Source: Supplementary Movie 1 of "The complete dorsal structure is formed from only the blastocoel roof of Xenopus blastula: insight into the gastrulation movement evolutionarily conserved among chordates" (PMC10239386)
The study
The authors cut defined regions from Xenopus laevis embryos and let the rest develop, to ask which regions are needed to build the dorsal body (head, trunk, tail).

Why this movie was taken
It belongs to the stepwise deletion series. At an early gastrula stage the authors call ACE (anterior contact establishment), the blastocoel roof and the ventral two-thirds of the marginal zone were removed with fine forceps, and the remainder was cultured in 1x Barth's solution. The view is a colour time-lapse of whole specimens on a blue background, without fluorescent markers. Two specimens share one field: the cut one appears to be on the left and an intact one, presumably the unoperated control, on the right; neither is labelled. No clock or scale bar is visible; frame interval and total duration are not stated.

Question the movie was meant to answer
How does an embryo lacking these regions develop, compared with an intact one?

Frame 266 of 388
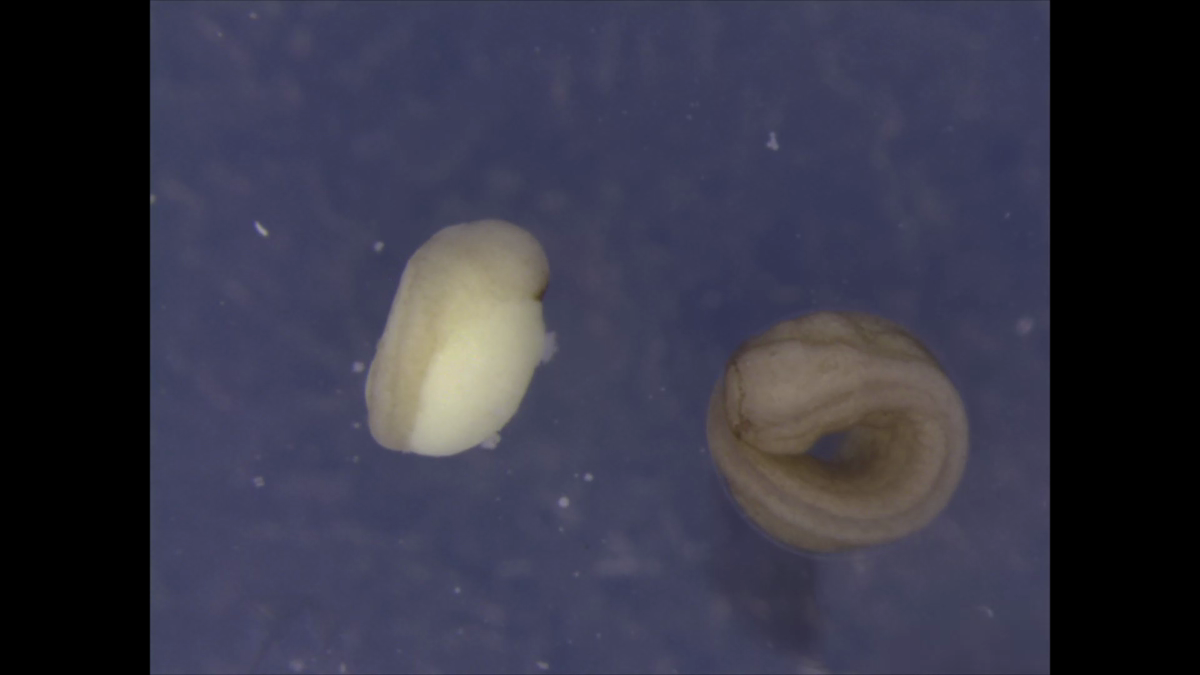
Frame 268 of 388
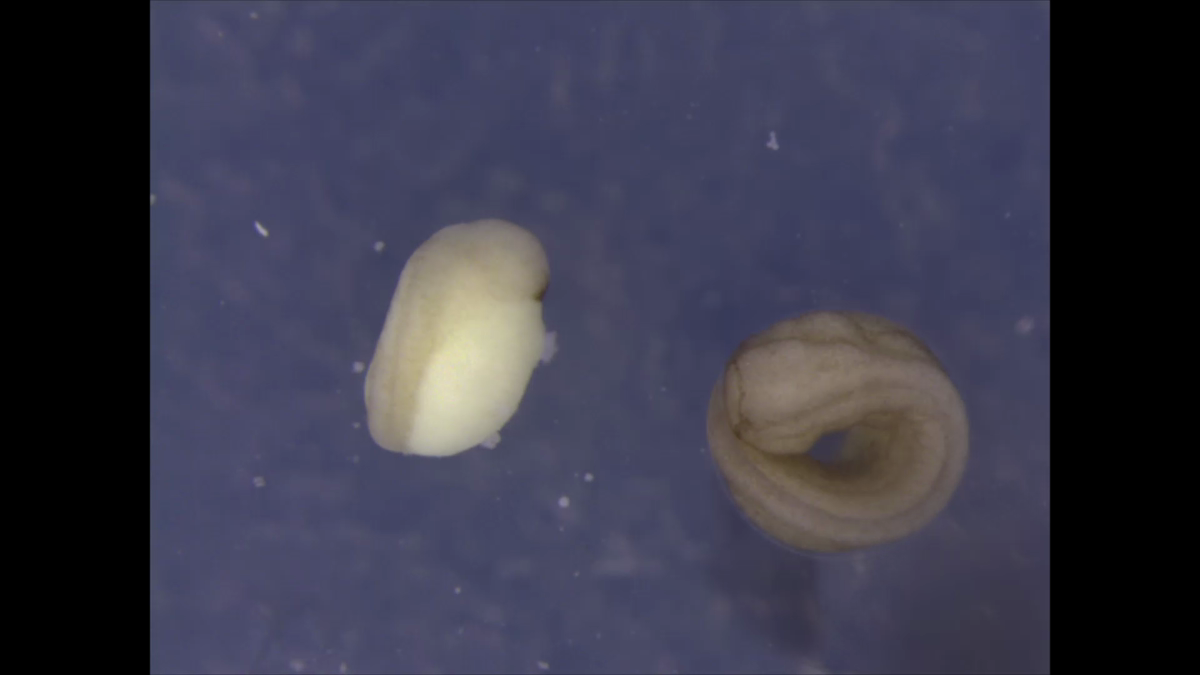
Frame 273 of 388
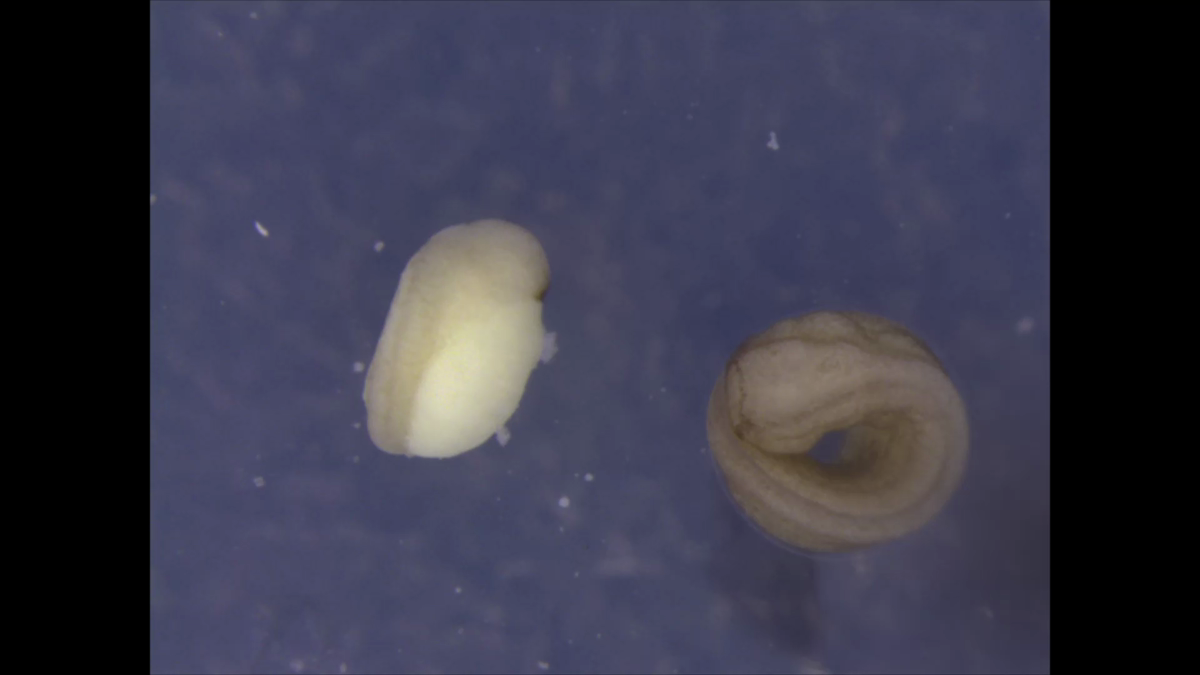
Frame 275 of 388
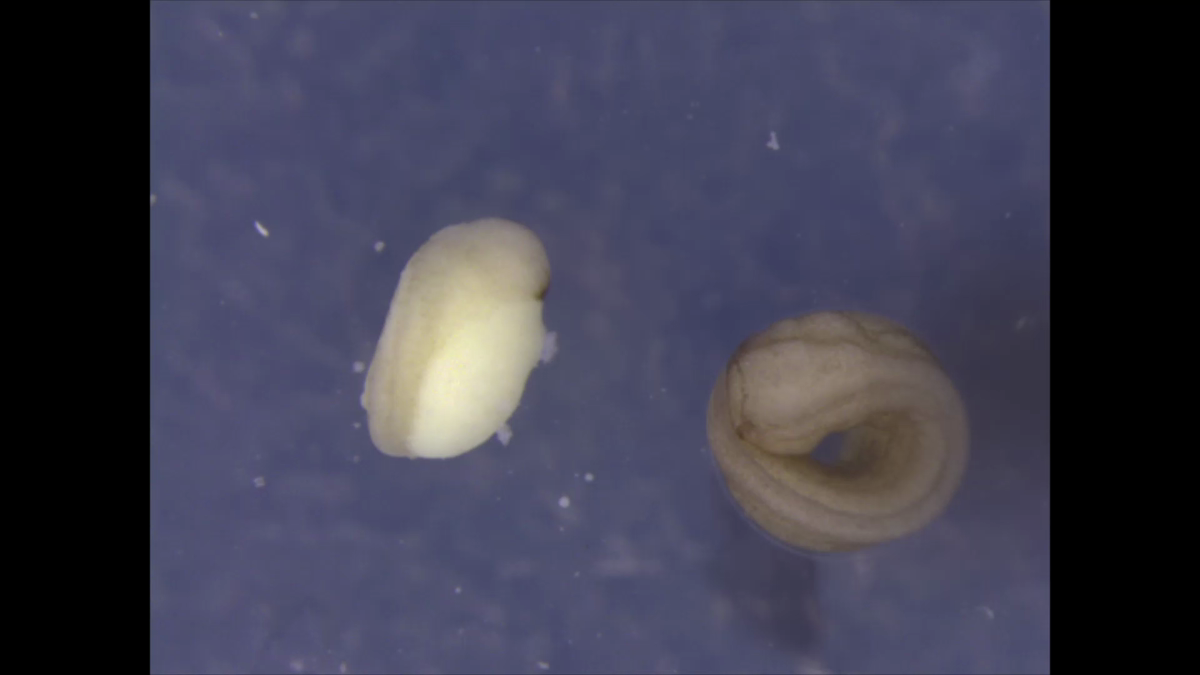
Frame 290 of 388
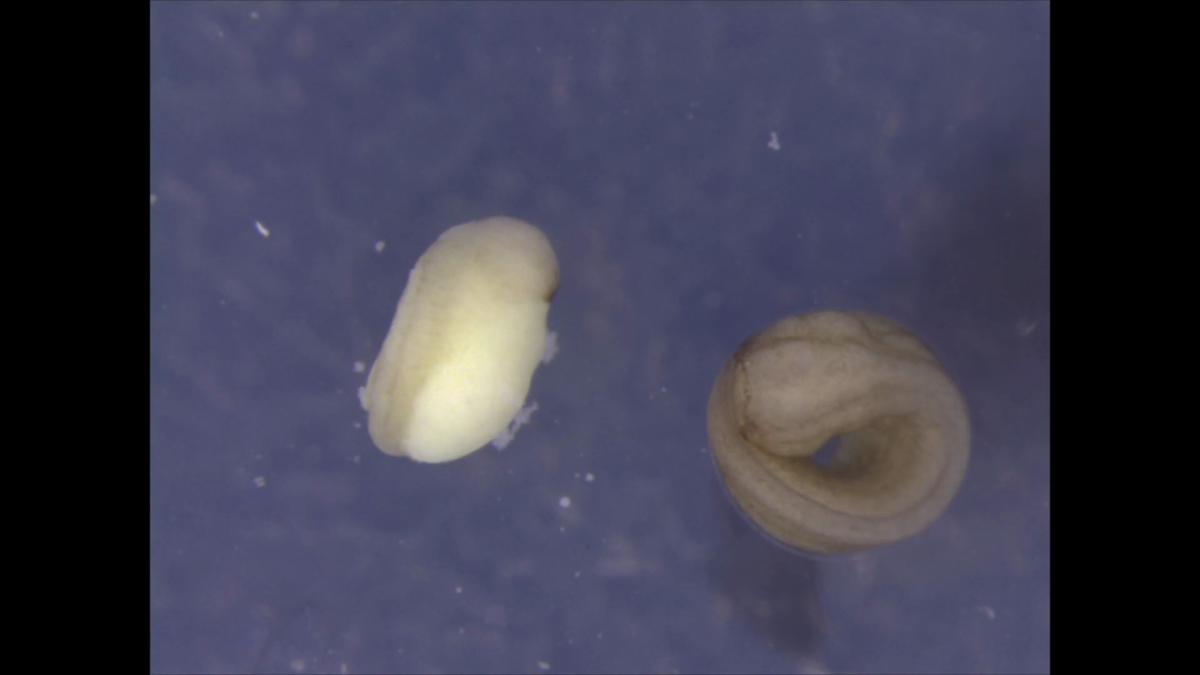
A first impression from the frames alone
Late apparent spread of dorsal or lateral tissue over endoderm that had stayed bare. The notes repeatedly say the endoderm stays uncovered. In the frames, the sharp border near frame 222 runs back from the dark patch and then along a narrow strip. By 255-266 the darker territory is much wider in the anterior half and the border runs obliquely toward the posterior end. By 299-343 the border is clear only posteriorly and the anterior flank looks smooth and continuous. Inference: remaining ectoderm or lateral mesoderm may be creeping over the yolk from anterior to posterior, a late partial enclosure. Loose material accumulates mainly on the posterior, still bare part, which would fit. Rolling of the dorsal side toward the viewer and brighter illumination are serious alternatives.

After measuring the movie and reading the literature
Apparent late skin spread is mostly turning
In one frog embryo cut so that its belly yolk lies bare, the darker back tissue seems to creep over the yolk, but measurements show the embryo is mostly turning and lengthening, and the bare-coloured area largely returns by the end.

The decisive tests for spreading, a surface label or sections on this specimen, do not exist, and only one embryo with this operation was filmed, from one side. What can be tested goes mostly against spreading.

The operated embryo keeps its dorsal marginal zone but has lost the tissue that would form belly skin. The first reader saw the border between darker dorsal tissue and white yolk move and fade from the front backward, and suggested late creeping over the yolk.

The fading is real. At just over half of body length, border contrast falls from 181 to 74 between frames 219 and 298, while farther back it holds at 157 to 168. Lighting is not the cause, since the first late brightness step is at frame 268.

The apparent loss of bare yolk has a plainer cause. A stripe taken as the dorsal midline turns about 10 degrees toward the viewer between frames 226 and 253. Rolling frame 226 by that angle in a simulation leaves 12,940 pixels of bare-coloured area; the real value at 253 is 12,704. In frames 253-298, with no roll toward the viewer, bare area falls only 6%. After the embryo rolls back it rises from 10,411 (frame 331) to 14,443 pixels at the end, within 3% of frame 226. The body also lengthens from 188 to 242 pixels between frames 219 and 298 while bright yolk at mid-width keeps its length: the dark front territory is growing longer, not consuming yolk.

Some measurements do not fit this account. The anterior border softens in frames 253-298 far more than simulated roll produces. The posterior strip, corrected for roll, widens from about 32 to 40 pixels before levelling off. Bare yolk ends as a smaller share of the grown silhouette (0.42 against 0.55). Slight thinning or creeping of retained tissue could contribute, as could shading on a narrowing yolk mass. Yet near the tail the sharpness returns by frame 388, which argues against lasting cover. Point tracking could not decide, since it follows the tone edge.

None of 4 other movies shows late covering. In MOESM3 a white mass stays uncovered; in MOESM4 a bare patch enlarges.

The source paper does not describe border movement. It reports related embryos without ventral epidermis, and Fig. 2e shows a white belly. The group's earlier paper, the nearest I opened, reports the same endpoint after roof removal alone. I conclude that late spreading is not supported: the apparent spread is mainly viewing angle and axis growth. A small, reversible softening of the anterior border in this single embryo remains of unknown cause.

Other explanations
1. Limited creeping or thinning of retained ectoderm or lateral tissue over anterior yolk, about 12% as main cause. For: softening without roll toward the viewer; intermediate-toned flank from about frame 264; 25% gain in strip width. Against: final bare area nearly back to frame 226; sharpness near the tail returns; no point shown to become covered (weak test).
2. Tone, shading or surface-curvature change in a narrowing, cell-shedding yolk mass, about 10%; it could explain reversible softening. Not tested directly.
3. Illumination alone, under 2%: fading starts before frame 268.
4. Pure roll with no tissue change, under 3%: simulated roll fails to soften the border enough.

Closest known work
PMC4402005 (opened by keyword passages), the nearest: blastocoel-roof-less embryos form dorsal structures with ventral epidermis absent (17/20 in X. laevis; reduced in two Bufo species). Same: dorsal axis on uncovered belly. Differs: marginal zone kept, endpoints only. Left as new: only an unexplained, partly reversible softening of the anterior border in one embryo.
PMC10239386 (source, opened): same operation, no border dynamics.
PMC3820245 (abstract opening only): two-phase Xenopus embryonic wound closure; a possible kind of edge movement.
PMC6994656 (abstract opening only): mesenchymal cells on embryonic aggregates re-form an epithelium.
Two further searches found nothing closer.

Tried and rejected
Dense optical flow, frames 219-345: bare-origin points kept bare colour, but flow follows the tone edge and was not validated, so it cannot rule out covering.
Automatic midline picking in a check jumped between stripes; its arcs were discarded and stripe minima were listed instead, the stripe being chosen by eye.
Fixed-width longitudinal kymograph suggested a fast front but mixes in roll and debris.
My first version gave true spreading 22-25% and had not measured bare area beyond frame 343. The extension to frame 388 and the simulated-roll control went against spreading, so it was lowered. The simulation assumes a round section and extrapolates the unseen side.
A check failed and was redone.

